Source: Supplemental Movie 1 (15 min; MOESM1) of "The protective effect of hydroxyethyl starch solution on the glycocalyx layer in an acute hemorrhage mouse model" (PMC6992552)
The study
The authors fit male BALB/c mice with a dorsal skinfold chamber, a window onto the skin microcirculation. Under anaesthesia they withdraw about 60% of the blood and replace it with saline, saline plus albumin, or saline plus hydroxyethyl starch 130 (HES130). They then examine the glycocalyx, the layer on the luminal surface of endothelial cells, and leakage of fluorescent tracers from vessels.

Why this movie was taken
It follows HES130 itself, labelled with fluorescein (FITC-HES130), in the living microcirculation. It was filmed about 15 min after the dye was given; companion movies were taken at 60 and 120 min. It is a single grayscale field, where brighter means more fluorescence. The text does not say whether this mouse had been bled. Frame interval and scale are not given, and no clock or scale bar is seen in the frames supplied.

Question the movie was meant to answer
Where is the labelled starch in and around the small vessels at this time after administration?

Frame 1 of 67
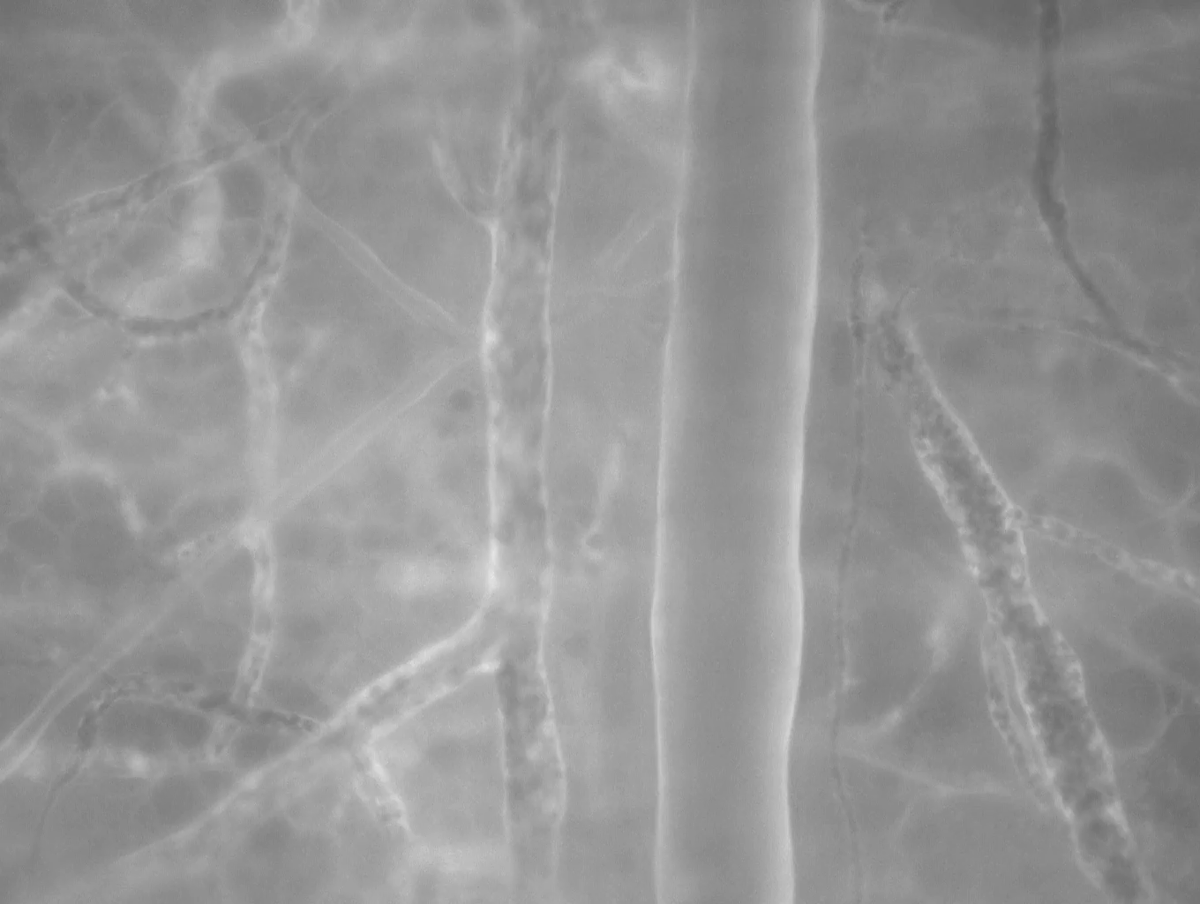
The skin's microvessels carry blood past fat and connective tissue here, with red cells travelling in plasma inside an endothelial tube lined by glycocalyx. Starch of about 130 kDa should stay largely in plasma while that barrier holds, keeping fluid in the circulation; in other vascular beds, an intact glycocalyx hinders large polymers from reaching the endothelium. FITC-HES130 tests where the starch actually goes.

About 15 minutes after dosing, the starch clearly outlines the vessels. Red cells exclude the dye and absorb light, so they appear as dark, granular columns in the branching vessel and the oblique vessel, with brighter plasma around them. The widest vessel has a smooth, grey lumen between sharp bright margins, probably because fast-moving red cells blur together and leave a cell-poor plasma layer at the wall. Starch in or on the wall could add to those margins, and this image cannot separate the two. Dim rounded profiles between vessels are probably adipocytes.

The tissue also glows diffusely, with brighter patches beside some vessels. Out-of-focus vessels, autofluorescence or escaped starch could each explain this, and without a pre-dye image one frame cannot establish leakage. Flow and vessel type also remain unproven from a still.

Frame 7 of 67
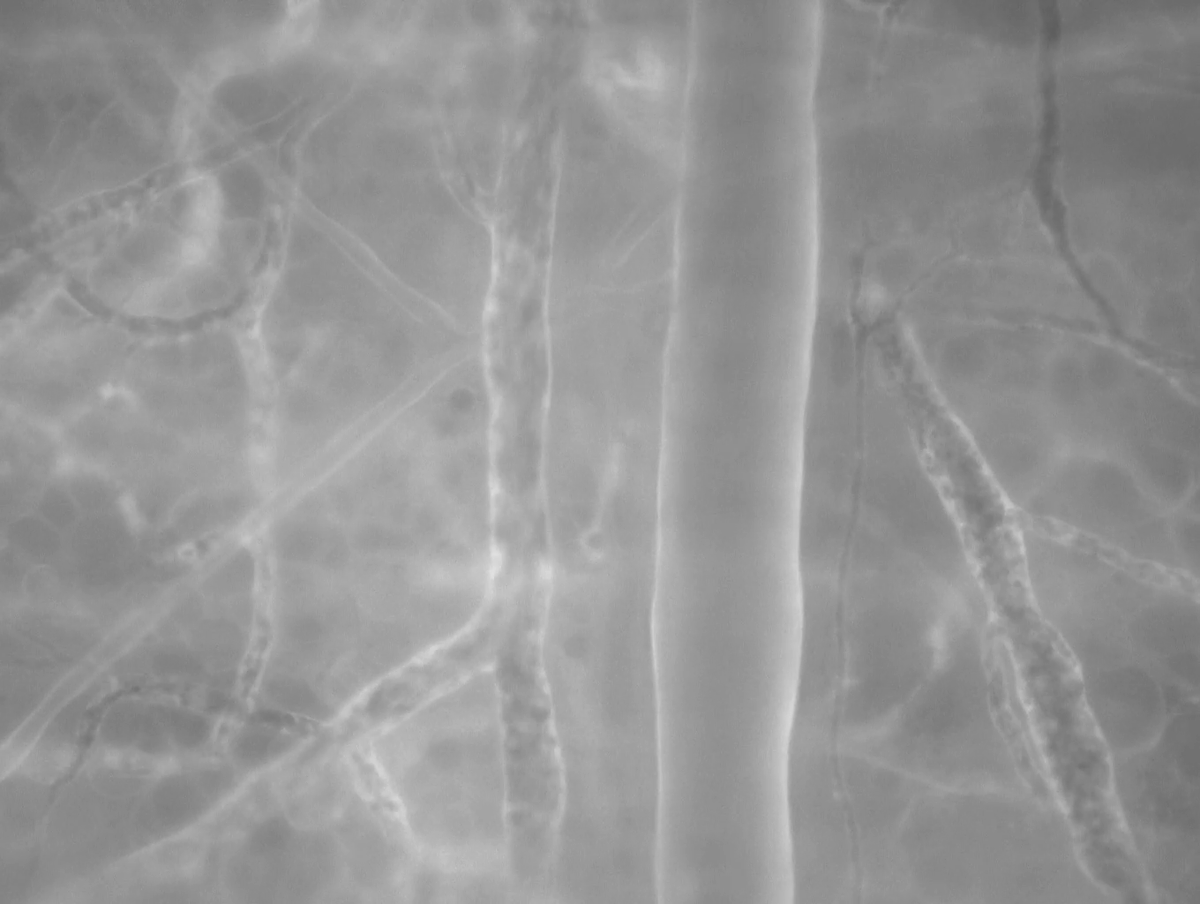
Blood is draining through the branching vessel, which behaves as a venule. Dark red-cell clumps and brighter starch-bearing plasma gaps advance from the lower trunk and from the side branch toward the fork, then leave together along the upper trunk. The lower column moves about half a trunk width per frame, the side branch faster, and the blood above the fork about twice as fast as the lower column, as expected where streams join. The oblique vessel's mottling drifts more slowly from its tapered end toward its wider end while the narrow branch empties into it, so it is probably a venule too.

The beads of starch signal along the branching vessel's wall also change as cells pass, which suggests that part of this margin is moving plasma squeezed between red cells and endothelium. A steady thin outline persists, so starch held at the wall is still possible. The widest vessel keeps its smooth lumen and even margins, consistent with fast cells blurring together, though not proof of it.

The bright tissue patches do not spread, so this short interval shows no measurable new leakage, and it does not rule out earlier or slow escape.

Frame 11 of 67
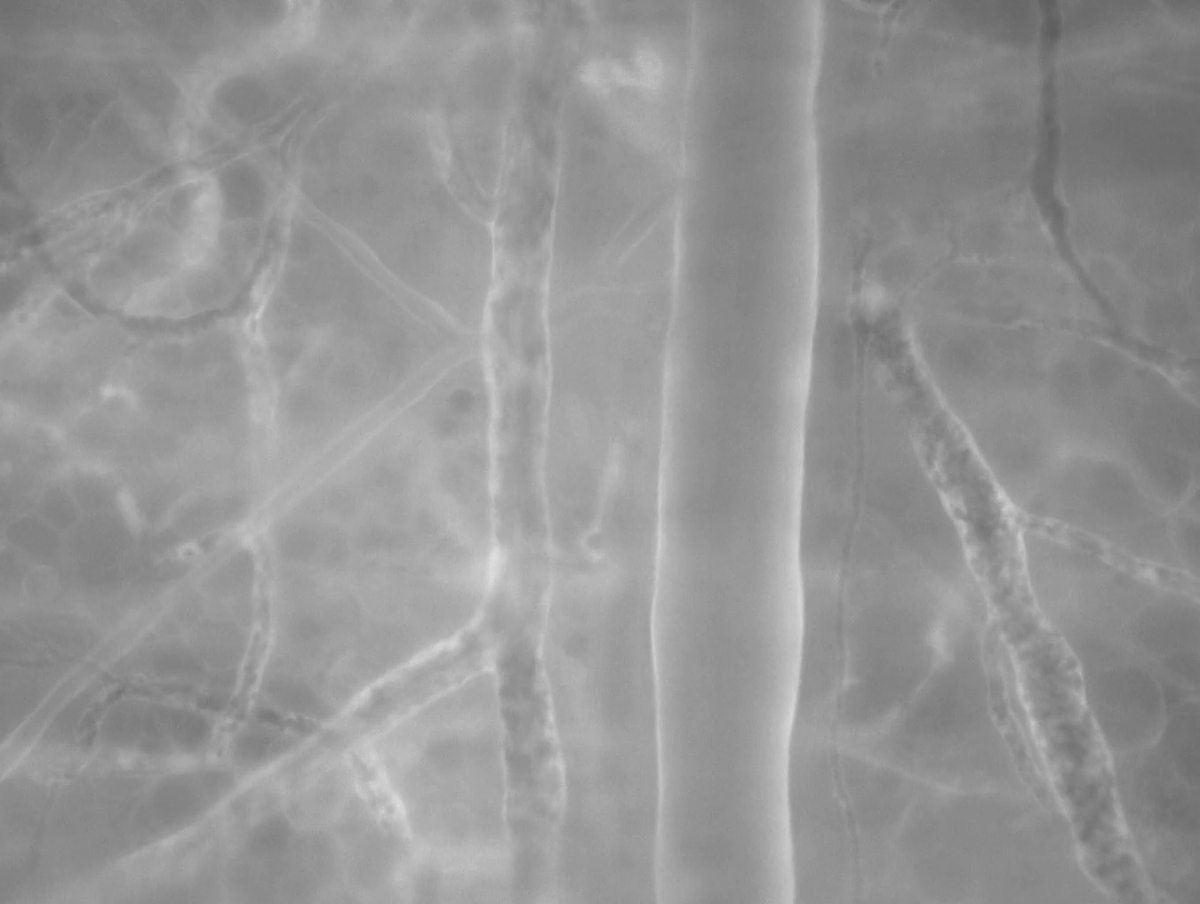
The small side vessels carry trains of red cells alternating with stretches of starch-bearing plasma, and flow in them does not stop. In the arc of the upper-left network the trains travel round toward its junction with the beaded vessel; in the lower-left loop they travel more slowly over the loop toward the side branch, which it probably feeds. In narrow vessels generally, red cells travel nearly single file, so local starch signal rises and falls as plasma gaps pass without any change in its overall concentration.

At the fork, the bright spot on the wall opposite the side branch is gone, supporting a moving plasma pocket there rather than fixed starch. The continuous thin margins remain.

The dark, narrow vessel beyond the oblique vessel looks unchanged because it is densely packed, but faint streaks in its column move steadily away from its junction with a fine vessel, so its cells are not stalled. The bright patch beside the trunk fades as its brightness slides toward the trunk wall. That is probably plasma moving in a deeper, unfocused vessel; tissue shows no progressive spread of starch.

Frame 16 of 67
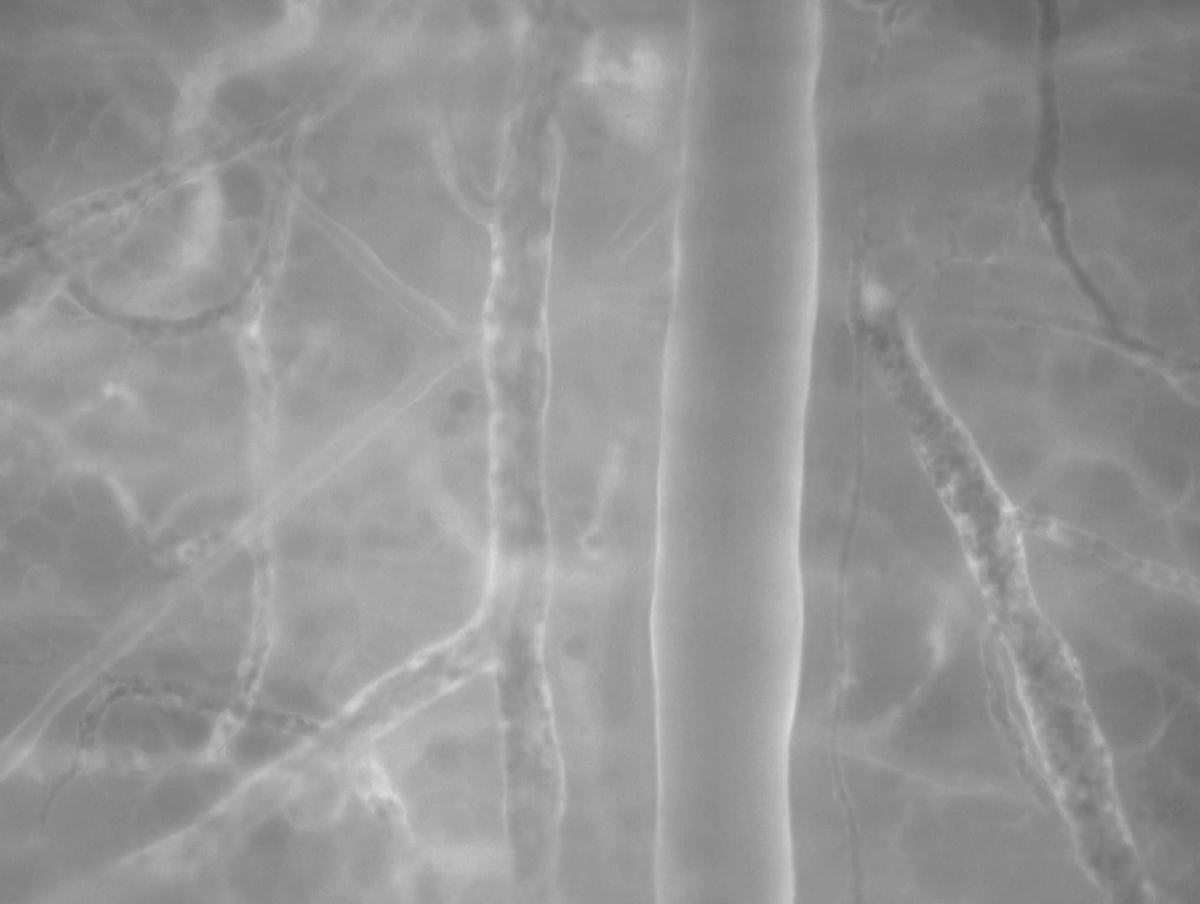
Blood keeps converging on the fork: red-cell clumps and starch-bearing plasma gaps arrive from the lower trunk and the side branch and leave along the upper trunk. The oblique vessel's mottling keeps drifting toward its wide end, and the dark narrow vessel beyond it still carries a dense column away from its junction with the fine vessel.

The patch below the side branch flickers because darker cells and brighter plasma move through it toward the side branch, so it is probably a small tributary. The patch between the branching and widest vessels changes shape slowly, its brightness creeping toward the trunk. Escaping starch should accumulate and spread outward; these signals move one way and reverse in brightness. Vessel margins stay equally sharp and the tissue does not shift, so a focal change is a poor explanation.

The patch beside the trunk has faded, and the bright spot on the side-branch wall just above the fork weakens with it, so part of that spot is probably plasma in the same deeper vessel rather than starch fixed at the wall. The widest vessel's continuous margins persist, still compatible with cell-poor plasma, wall-associated starch, or both.

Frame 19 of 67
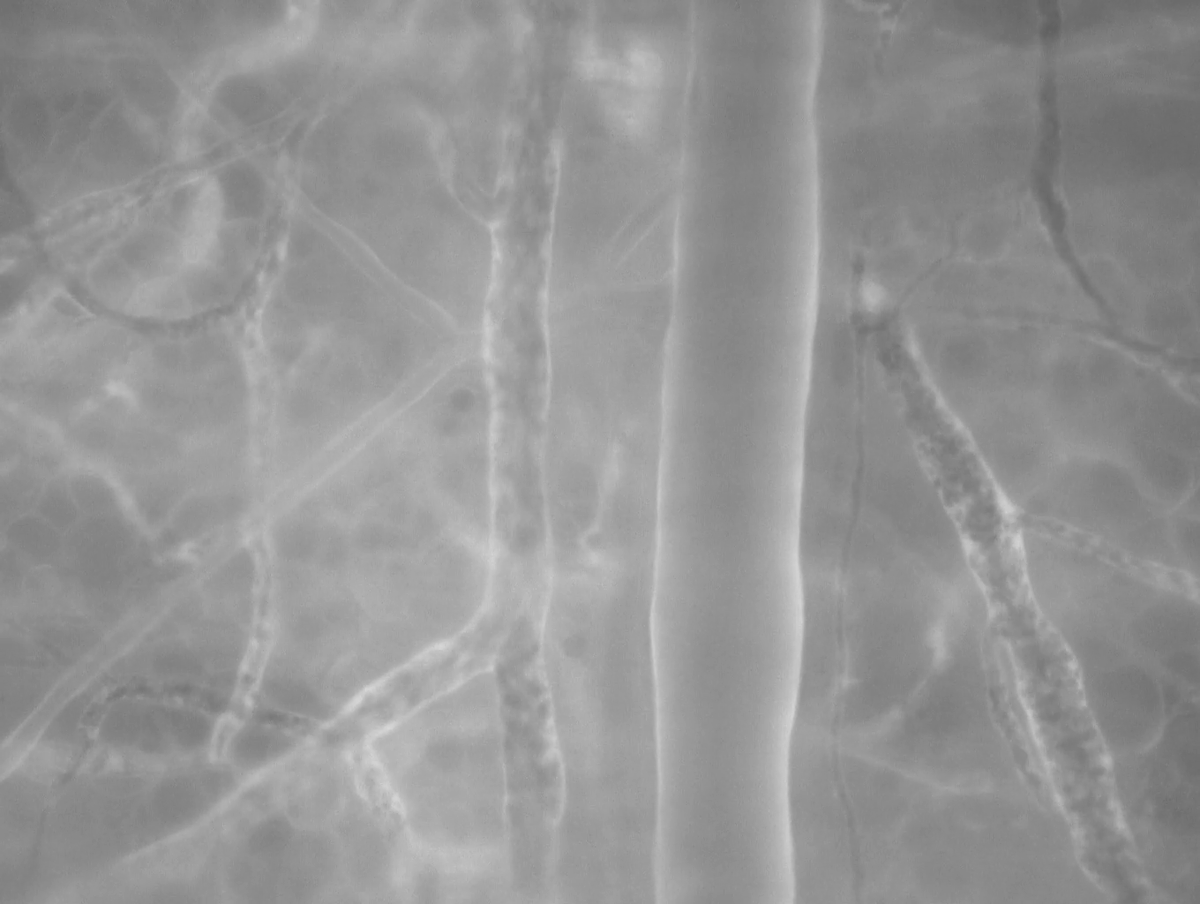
Some of the diffuse glow comes from starch still inside vessels. The patch below the branching vessel's side branch now resolves into a small tube with bright margins and a dark, granular interior. Its cells and plasma gaps advance toward the side branch, so it is a tributary microvessel carrying labelled plasma, and it sharpens because a bright plasma stretch gives way to separate cells. The patch beside the widest vessel changes slowly and does not spread.

Red cells and plasma keep merging at the fork, where a pale zone meets a more sharply defined dark column in the trunk below. The lower stream speeds up and narrows as the side branch joins it, which probably stretches and blurs its cells there; out-of-focus plasma crossing the fork could pale the lumen further. The oblique vessel keeps draining past its narrow branch, whereas the widest vessel's bright margins persist without resolving plasma from wall-bound starch.

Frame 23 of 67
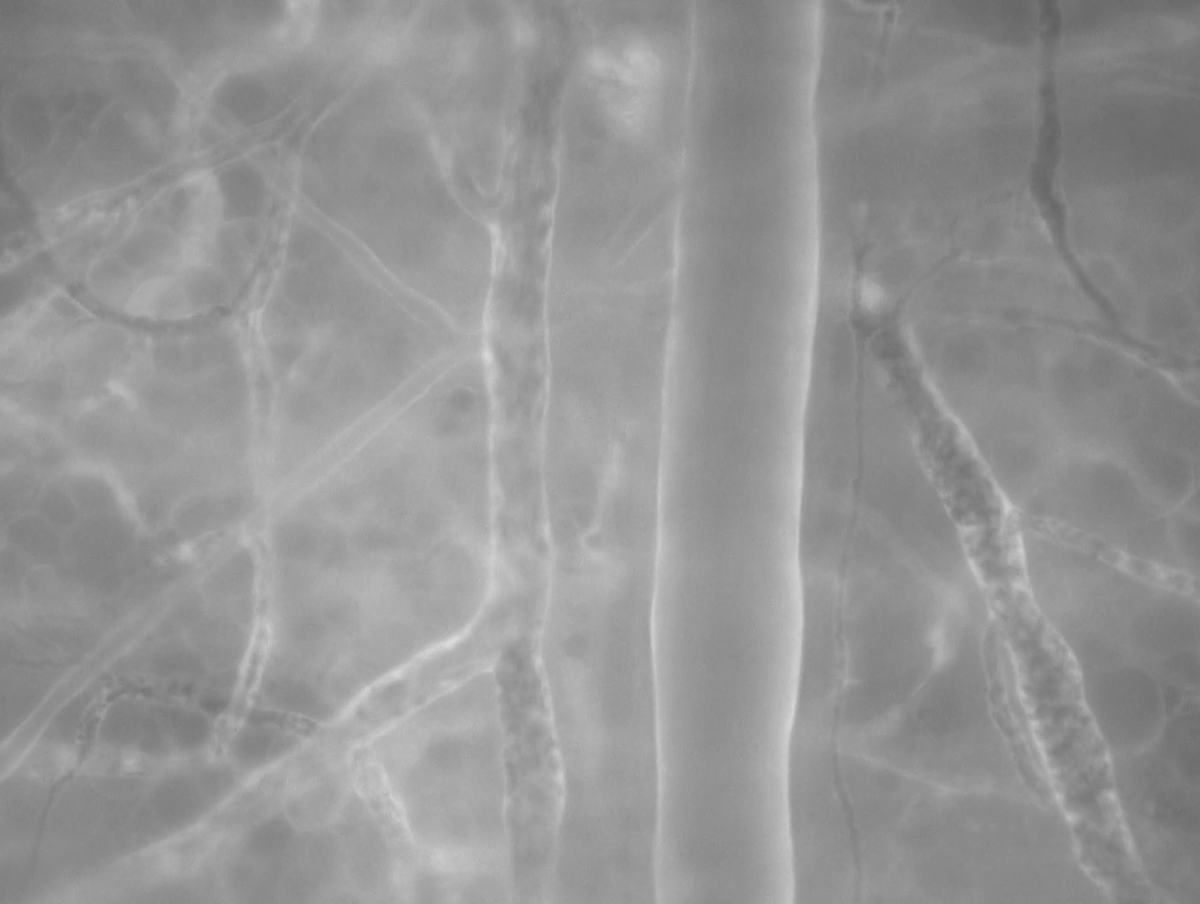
The branching vessel keeps collecting red cells and starch-bearing plasma from its two lower branches. The pale zone at the fork stays in place while cells move through it: the dense lower column runs up to it, and fainter streaks leave above. A passing plasma pocket should have moved on, so a standing effect is more likely. Acceleration as two streams merge would stretch and blur the cells at the same spot each time, and out-of-focus fluorescence crossing the fork could add to it.

The narrow branch off the oblique vessel now shows clearer bright gaps between its dark cells, and both travel toward the oblique vessel, so this is a perfused tributary with starch-bearing plasma between its cells. The dark narrow vessel still carries its packed column away from the junction with the fine vessel.

The widest vessel's starch-bright margins persist without an expanding halo, and the nearby patch does not spread. Within this interval there is no visible new leakage, but wall-associated starch still cannot be separated from marginal plasma.

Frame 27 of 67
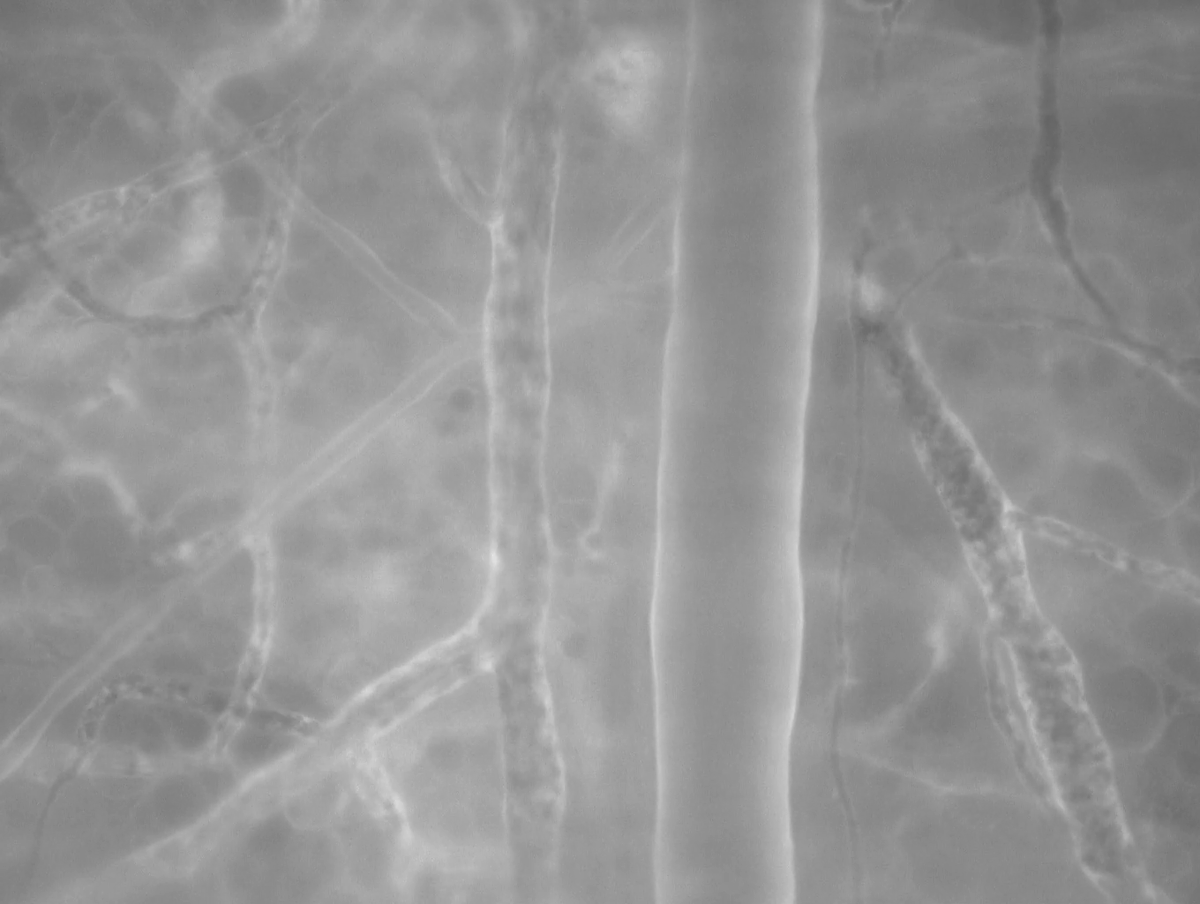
A plasma-rich stretch is arriving at the fork from below. The trunk below the fork has lost part of its dense column and holds a paler mixture of cells and starch-bearing plasma, while the side branch delivers a more distinct string of dark cells. Both flow toward the fork, so this is a change in what two tributaries bring, and mottling now runs more evenly through the junction because the column below it is less dense.

Between the branching trunk and the beaded vessel beside it, a diffuse patch begins to brighten. Its brightness enters at the end away from the trunk and shifts toward the trunk, retracing the path of the patch that faded earlier. Escaped starch would spread in all directions, so a second plasma-rich stretch in a deeper, unfocused vessel is more likely. The beaded vessel is also at its palest so far, with few cells along it. The widest vessel's margins are unchanged.

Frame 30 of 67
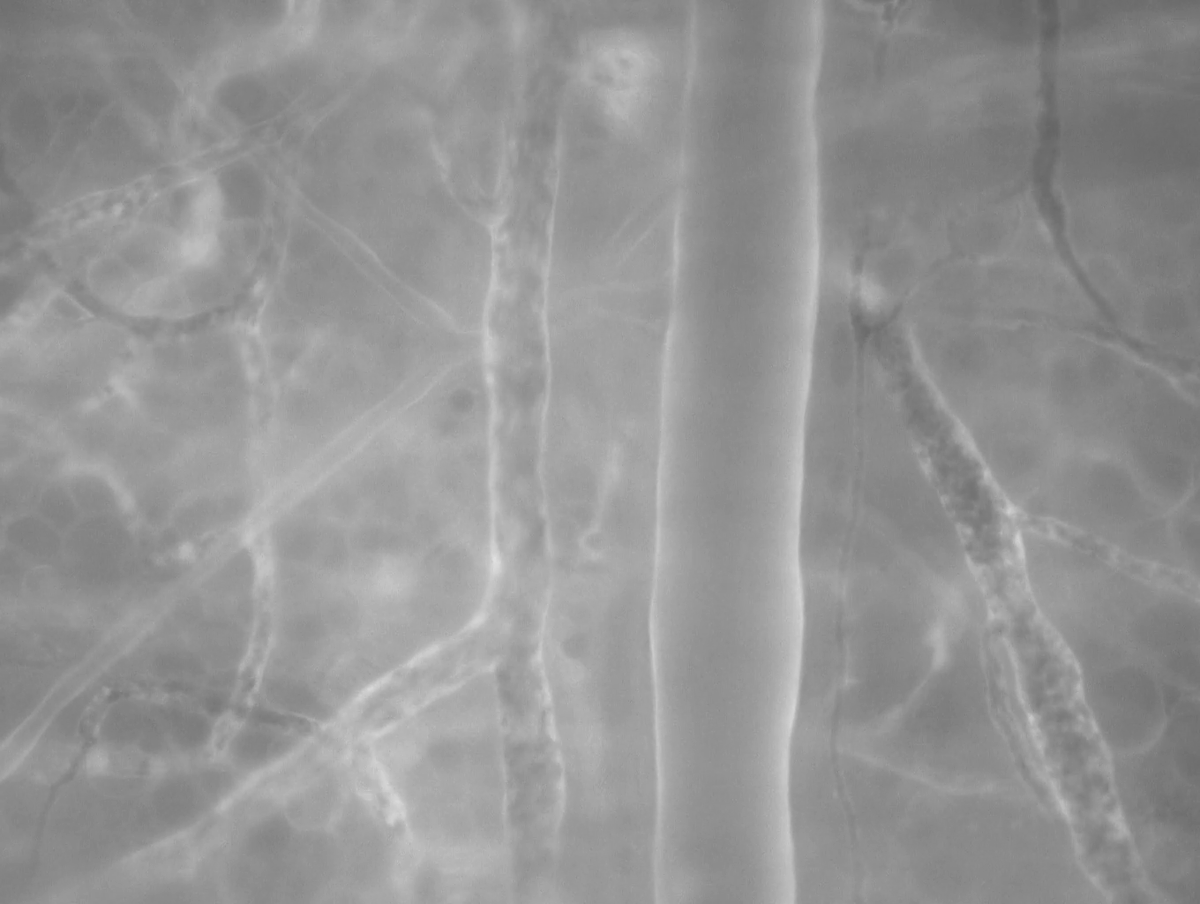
Both streams entering the fork are now richer in starch-bearing plasma. The trunk below it is still paler than it was before this plasma stretch arrived, with darker cell clumps following farther down, and the side branch has lost its distinct string of cells and carries a paler mixture. The cell content of each tributary therefore varies separately while flow toward the fork continues. Mottling in the oblique vessel keeps drifting, so it remains perfused.

The bright patch between the upper branching vessel and the widest vessel now resolves into a ring with dark spots inside. Its brightness creeps toward the trunk, which suggests a slow, looped or end-on microvessel containing labelled plasma and a few red cells, and makes a leak into tissue less likely, though not excluded.

The patch beside the trunk brightens and moves toward the trunk without widening in all directions, giving no clear sign of new leakage. The widest vessel's starch-bright margins are unchanged.

